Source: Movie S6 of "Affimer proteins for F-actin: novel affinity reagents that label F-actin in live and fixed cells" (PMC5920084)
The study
The authors test Affimers, small synthetic binding proteins selected against F-actin, as labels for the actin cytoskeleton in live and fixed cells, and compare them with the existing live-cell probes Lifeact and F-tractin.

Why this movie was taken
It is one of a set of photobleaching (FRAP) recordings, one per probe; this one is the Lifeact comparison. A live COS-7 cell at 37 °C expresses eGFP-Lifeact, a 17-residue actin-binding peptide fused to eGFP (shown in grey; brighter means more probe). The black rectangle marks the area, close to the cell membrane, chosen for bleaching with full 488 nm laser power; imaging otherwise uses low laser power. Zeiss 880 Airyscan confocal, single panel. The printed clock runs from 0 to about 63 s over 190 frames, on average about 0.33 s per frame; the exact frame of the bleach is not stated. Scale bar 2 µm.

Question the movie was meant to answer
How does the eGFP-Lifeact signal inside the rectangle behave over time around the bleach, compared with the rest of the cell?

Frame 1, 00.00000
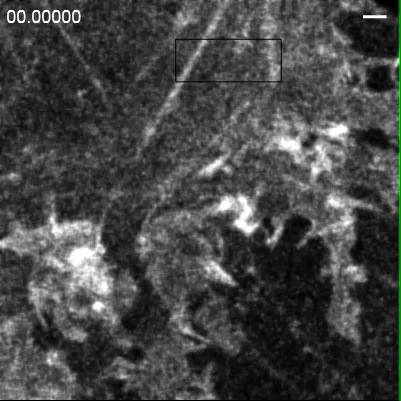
This COS-7 cell holds its edge in shape with several kinds of F-actin array: contractile stress fibres, a finer cortical meshwork, and denser branched or bundled actin where the membrane protrudes or folds. eGFP-Lifeact reports them by binding reversibly along filaments, while unbound probe, some of it probably on actin monomers, diffuses through the cytoplasm as a diffuse haze. In other work Lifeact binds F-actin only weakly, with micromolar affinity, and swaps on and off within seconds, whereas stress-fibre actin itself generally turns over more slowly.

Bleaching destroys eGFP fluorescence but should leave the filaments in place. Any return of signal would therefore combine diffusion of fresh probe, exchange of probe on existing filaments and replacement of the actin; its speed, and whether the fibre returns in its old position, help to separate these.

The cell is still in its pre-bleach state: a straight stress fibre crosses the rectangle with no drop in Lifeact signal at the boundaries, beside a fainter bundle and diffuse probe. Elsewhere, Lifeact is concentrated in irregular patches and short spikes along the ragged margin, probably ruffles or retracting protrusions, although thicker, folded cytoplasm would also look brighter. These unbleached regions serve as the comparison.

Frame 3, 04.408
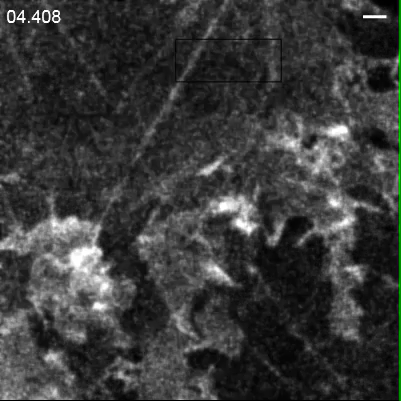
Lifeact has lost fluorescence in and around the rectangle, most likely because the bleach pulse fell in the unrecorded gap between clock 0.314 and 4.408 s. The actin itself appears intact, since the stress fibre still runs through the rectangle on its old line, dimmer but unbroken, and the fainter bundle beside it is still there.

The loss has no sharp edge. Cytoplasm and fibre well outside the rectangle have dimmed too, while the actin-rich patches along the ragged margin stay bright and keep roughly their shape. This fits a mobile probe: during the pulse, bleached Lifeact probably diffused out and unbleached Lifeact came in and bound to the existing filaments, blurring the boundary and partly refilling the fibre before imaging resumed. Incomplete bleaching would also leave a visible fibre, and scattered laser light or a small focus shift could add to the wider dimming. Later frames must show whether signal is still returning.

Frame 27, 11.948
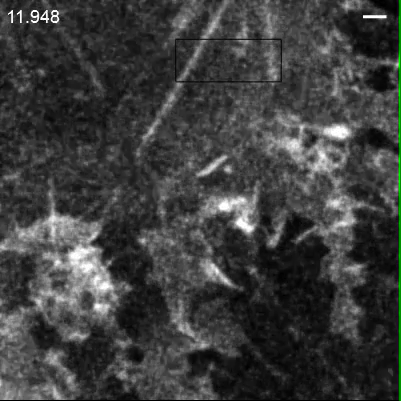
Fresh Lifeact is reloading onto actin filaments that stayed in place. The stress fibre brightens along its old line, regaining about half of its lost signal in the rectangle by 5.7 s, nearly two-thirds by 7 s and about three-quarters by 12 s, so the gain slows but continues. The fainter far-side bundle also returns. Unbleached cytoplasm near the margin stays constant, so this is not a general brightening. The fibre refills along its whole bleached length with no front creeping in from the ends. Diffuse probe beside it fell by a similar fraction and rises in step, which suggests quick swapping between filaments and local haze, with refilling probably limited by diffusion from outside the broad bleached zone. Stress-fibre actin itself exchanges over about 5 min in other cells (PMC9639824), so incomplete bleaching or actin replacement cannot explain most of the gain.

Outside the rectangle, the fibre's faint stretch toward the ragged margin is lost by 4.7 s, while a thin segment stays attached to the large actin-rich patch. The same gap was open at 0 s and closed at 0.3 s, so a lasting break is unlikely. The patch loses its brightest core and becomes more open, and a spike on it lengthens, so marginal actin is remodelling while the bleached fibre holds still.

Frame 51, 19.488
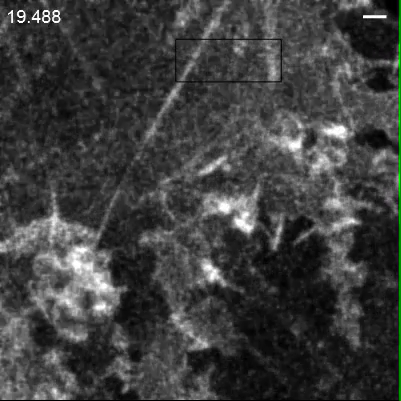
Lifeact exchange on the bleached filaments is now close to balance: over these 7.5 s the stress fibre in the rectangle gains only a few percent more. Summed across its width, its signal is back to within about 5% of the pre-bleach level, so nearly all the bound probe is exchangeable. The haze around it is still somewhat dimmer than before the bleach and creeping upward, as expected if unbleached probe is still diffusing in from the rest of the cell.

The gap between the fibre and the thin segment at the actin-rich patch fills abruptly at about 19.2 s along nearly the same line. Faint oblique bundles appear nearby at about the same time. Filament assembly across the whole gap within a fraction of a second is unlikely, so a small focus or height change probably brought an existing stretch into view.

The marginal patch keeps its outline and spike while its bright interior rearranges, consistent with local actin turnover. The broad, weakly labelled flap facing it across the dark gap keeps dimming and shrinking, which may be a retracting or lifting protrusion. Nearby, two short protrusions that met in a V give way to one straight spike.

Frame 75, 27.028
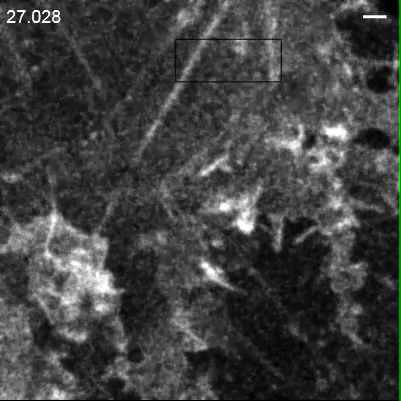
The bleached stress fibre stays at its plateau, with Lifeact still marking it along the same line and no sustained brightening, so probe exchange probably continues near balance on a stable actin scaffold. Between the two bundles, an existing diffuse streak slowly brightens, an early sign of actin gathering there or of a structure moving into the plane.

Beyond the rectangle, the bridge to the marginal patch disappears again by about 20 s, and the thin segment reaches a little further toward the fibre near 24.5 s without clearly joining it, while its end at the patch persists. The separate fibre deeper in the cell does not change in a consistent opposite rhythm, so it gives no independent sign of a focus shift. The speed of the changes still makes an existing stretch slipping in and out of the optical section likelier than repeated breakage and repair.

The marginal patch remodels more gradually: its edge below the thin segment pushes outward by about 0.9 µm and becomes angular, leaving a shallow dip between this corner and the spike, while its bright interior redistributes. Local actin assembly, perhaps with tension at these two attachment points, could produce this, though part may be the changing plane.

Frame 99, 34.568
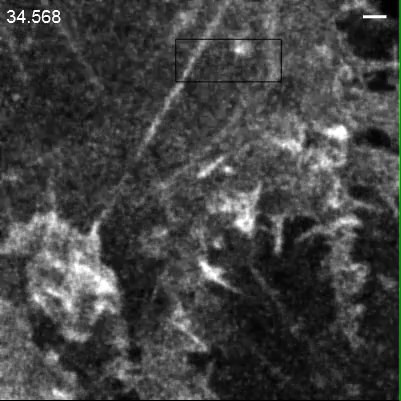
The marginal actin patch is remodelling where the thin fibre segment joins it. Its blunt corner rounds outward by about 29.5 s, then draws into a tapered peak whose tip brightens and runs into the segment, leaving a notch about 1.5 µm deep between peak and spike by 32 s. Myosin-driven tension along the fibre could pull the corner out and gather filaments there, but the tip bends near 33.3 s, so local actin assembly is equally plausible. At the patch's other spike, the bright root inside the patch fades by about 31 s, so the patch is not simply brightening everywhere.

In the rectangle, Lifeact still marks the stress fibre along its old line with no sustained gain, supporting the plateau. Between the two bundles, the brightening streak condenses into a compact punctum by about 28 s and doubles in contrast by the end of the interval compared with 20 s. It may be a small actin cluster or a filament bundle seen partly end-on, and it shows that bleached cytoplasm has enough fluorescent probe to label such structures.

The fibre's gap closes for about 1 s from 27.3 s and again near 34.3 s, each time on the same line, favouring an existing fibre crossing a shifting focal plane.

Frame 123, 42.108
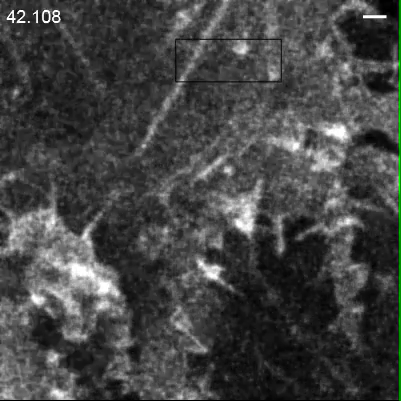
The marginal patch's anchorage to the thin fibre segment is shifting. The tapered peak's base slides about 0.8 µm sideways toward the patch's other spike at a steady 0.1 µm/s, and the segment tilts while its outer end stays roughly in line with the stress fibre. Flow or reassembly of the patch's actin beneath a held outer end could do this. The bright tip from 34.6 s does not elongate steadily, so simple outgrowth is less likely. Inside the patch, Lifeact dims behind the peak but stays concentrated in a central band, consistent with continued local turnover.

The fibre's gap reopens by 35.8 s and stays open apart from a faint, momentary bridge near 37.7 s. Such a brief return fits an existing stretch near the limit of the optical section, though the fibre may also be thin there.

In the rectangle, Lifeact still marks the fibre on its old line without further gain. The punctum has stayed within about 0.3 µm for about 14 s, suggesting a tethered structure rather than a freely diffusing one. A second patch of probe, beside the fibre just outside the rectangle, is condensing in the same way, so this clustering is not peculiar to the bleached box.

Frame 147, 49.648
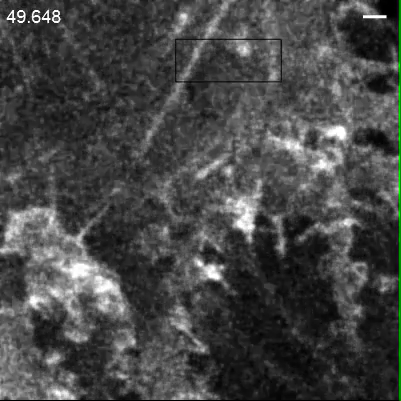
The actin patch keeps drawing back at its attachment to the thin segment. The peak at the segment's base retreats about another 0.5 µm toward the spike, and the flank beyond it follows, so the notch already present between spike and peak becomes narrower and shallower, about 1 µm deep by the end compared with nearly 1.4 µm at 42.1 s. The lobe below the spike keeps its outline and the bright central band persists. Inward actin flow under cortical tension could carry the corner back this way, though disassembly at the retreating flank would too. The segment repeatedly brightens and dims, giving no evidence of steady growth.

The gap between segment and stress fibre is open for most of the interval but nearly closes for under a second around 45.6 s on the old line. A stretch near the edge of the optical section is the simplest reading, though it may also be thin.

In the rectangle, Lifeact still marks the fibre and far-side bundle in place without sustained gain, so the actin scaffold has held for about 45 s since bleaching. The fibre stands out slightly less because it looks a little broader and the surroundings brighter. The punctum drifts only slightly, and the second one just outside the rectangle becomes more compact.

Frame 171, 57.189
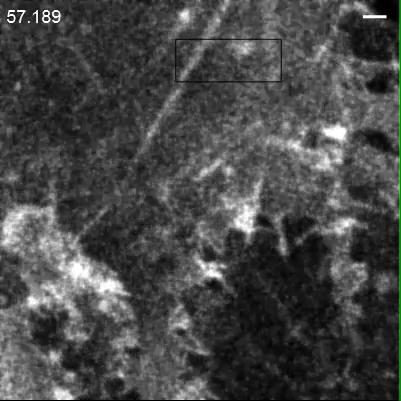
The bleached stress fibre is still held in place, and Lifeact marks it on the same line. It looks broader and fainter than at 30 s, most clearly just outside the rectangle, but its signal summed across the width is nearly unchanged. That points to blurring by a shift in height, or slight splaying of the bundle, rather than loss of bound probe. The rectangle's punctum and far-side bundle stay recognisable for most of the interval, then look more diffuse by 57.2 s. The second punctum beside the fibre is sharper than before, so the whole field is not blurring equally and structures probably lie at different heights.

Between fibre and patch, no clear bridge forms: the main fibre can be followed slightly further toward the patch from about 54 s, but the thin segment loses its outer end by 57.2 s. A continuous fibre partly outside the optical section or a thinned one would both fit.

The patch's bright actin stays concentrated in its central band, which by the end reaches the outer edge as a small point, perhaps a local bundle or fold. The peak at the segment's base keeps sinking back, so the notch between spike and segment is largely lost by 57 s, leaving a sloping edge.

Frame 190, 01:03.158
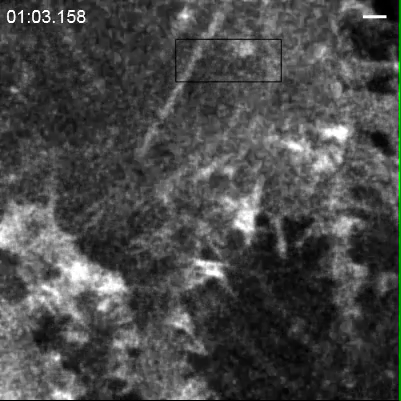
Lifeact still marks the bleached stress fibre at 63 s, with no sustained gain. The fibre is broader and its peak lower than in mid-movie, equally inside and just outside the rectangle, while its summed signal stays within about 5% of the pre-bleach value. Diffuse signal in and around the rectangle has also returned to about its starting level. Recovery of the fibre therefore looks essentially complete, and the late softening is better explained by a change in height or slight loosening of the bundle than by bleaching during imaging, which would lower the summed signal too. Because the fibre came back on its old line within seconds, the movie reports mainly probe mobility and says little about how fast its actin turns over.

The thin segment at the marginal patch fades from about 60 s and can no longer be singled out at the end. Several fine oblique bundles lie near it in the last seconds while the main fibre looks slightly kinked, so a final plane shift or cell movement is likelier than sudden disassembly.

The patch's peak at the segment's base flattens, leaving a smoother slope down from the spike, perhaps through lost tension or local actin turnover. Its bright central band persists, but the small point I called a possible bundle or fold comes and goes, so it was probably only fluctuation.

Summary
The COS-7 cell keeps stable stress fibres beside a margin whose actin remodels within seconds. Lifeact labels both by binding reversibly to filaments, with unbound probe diffusing between them. At 0 s a straight fibre crosses the rectangle with no drop in signal. Bleaching probably fell between 0.314 and 4.408 s. At 4.408 s the fibre and the haze in the rectangle have both lost about half their signal, and the loss fades gradually over several micrometres with no sharp edge. The fibre refills along its whole length on its old line: about half of the loss is regained by 5.7 s, nearly two-thirds by 7 s and three-quarters by 12 s. By about 20 s its signal, summed across its width, is close to the pre-bleach level. Fresh probe most likely exchanged onto filaments that stayed in place. Late in the movie the fibre broadens and its peak falls inside and outside the rectangle alike, while its summed signal holds, fitting a height change or slight splaying rather than imaging bleach.

Meanwhile the marginal patch draws out a peak toward a thin fibre segment and forms a notch about 1.5 µm deep (by about 32 s). The peak then retreats at about 0.1 µm/s and the notch flattens to a slope by the end. The gap between segment and fibre briefly closes several times, probably through changing focus, with thinning possible. A broad flap facing the patch dims and shrinks.

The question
Largely answered for this one cell. Lifeact in the rectangle falls to about half, recovers quickly and then more slowly until about 20 s, and stays on its plateau. Bound and diffuse signal fall and rise nearly together, which suggests rapid exchange on filaments with refilling limited partly by diffusion. Nearby cytoplasm and fibre dim less with distance, while unbleached cytoplasm and the large actin patch at the margin stay nearly constant through the recovery. Recovery in seconds is far faster than the roughly 5 min reported for actin turnover in stress fibres of other cells (PMC9639824), so the movie says little about actin turnover. The bleach and earliest recovery are unrecorded, some probe probably exchanged during the pulse, and focus drifts, so a true half-time and a comparison with other probes need faster recording and several cells.

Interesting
1. The marginal patch's edge curves inward between a spike and the thin segment, most deeply at about 32 to 35 s, then its corner retreats about 2 µm in 20 s. Inward actin flow under cortical tension could do this, as could local actin loss. The shape change is clear, its cause uncertain. Cutting the segment with a laser or inhibiting myosin II, with volume imaging, would separate them.

2. Another marginal actin cluster changes from an open arc at 0 s to a compact wedge with a spike by 34.568 s, and stays so to the end. This may be contraction or bundling at a retracting edge. I am moderately sure of the compaction. Imaging labelled myosin and fascin, and blocking Arp2/3 or myosin, would test it.

3. A faint streak in the bleached area condenses into a punctum by about 28 s, stays nearly in place, and is more diffuse at 63 s. A second one condenses beside the fibre just outside the rectangle and remains compact, so the bleach alone is unlikely to be the cause. They could be tethered actin clusters, endocytic sites or bundles seen end-on. Their persistence is fairly clear, their identity a guess. Volume imaging with clathrin and vinculin markers would help.

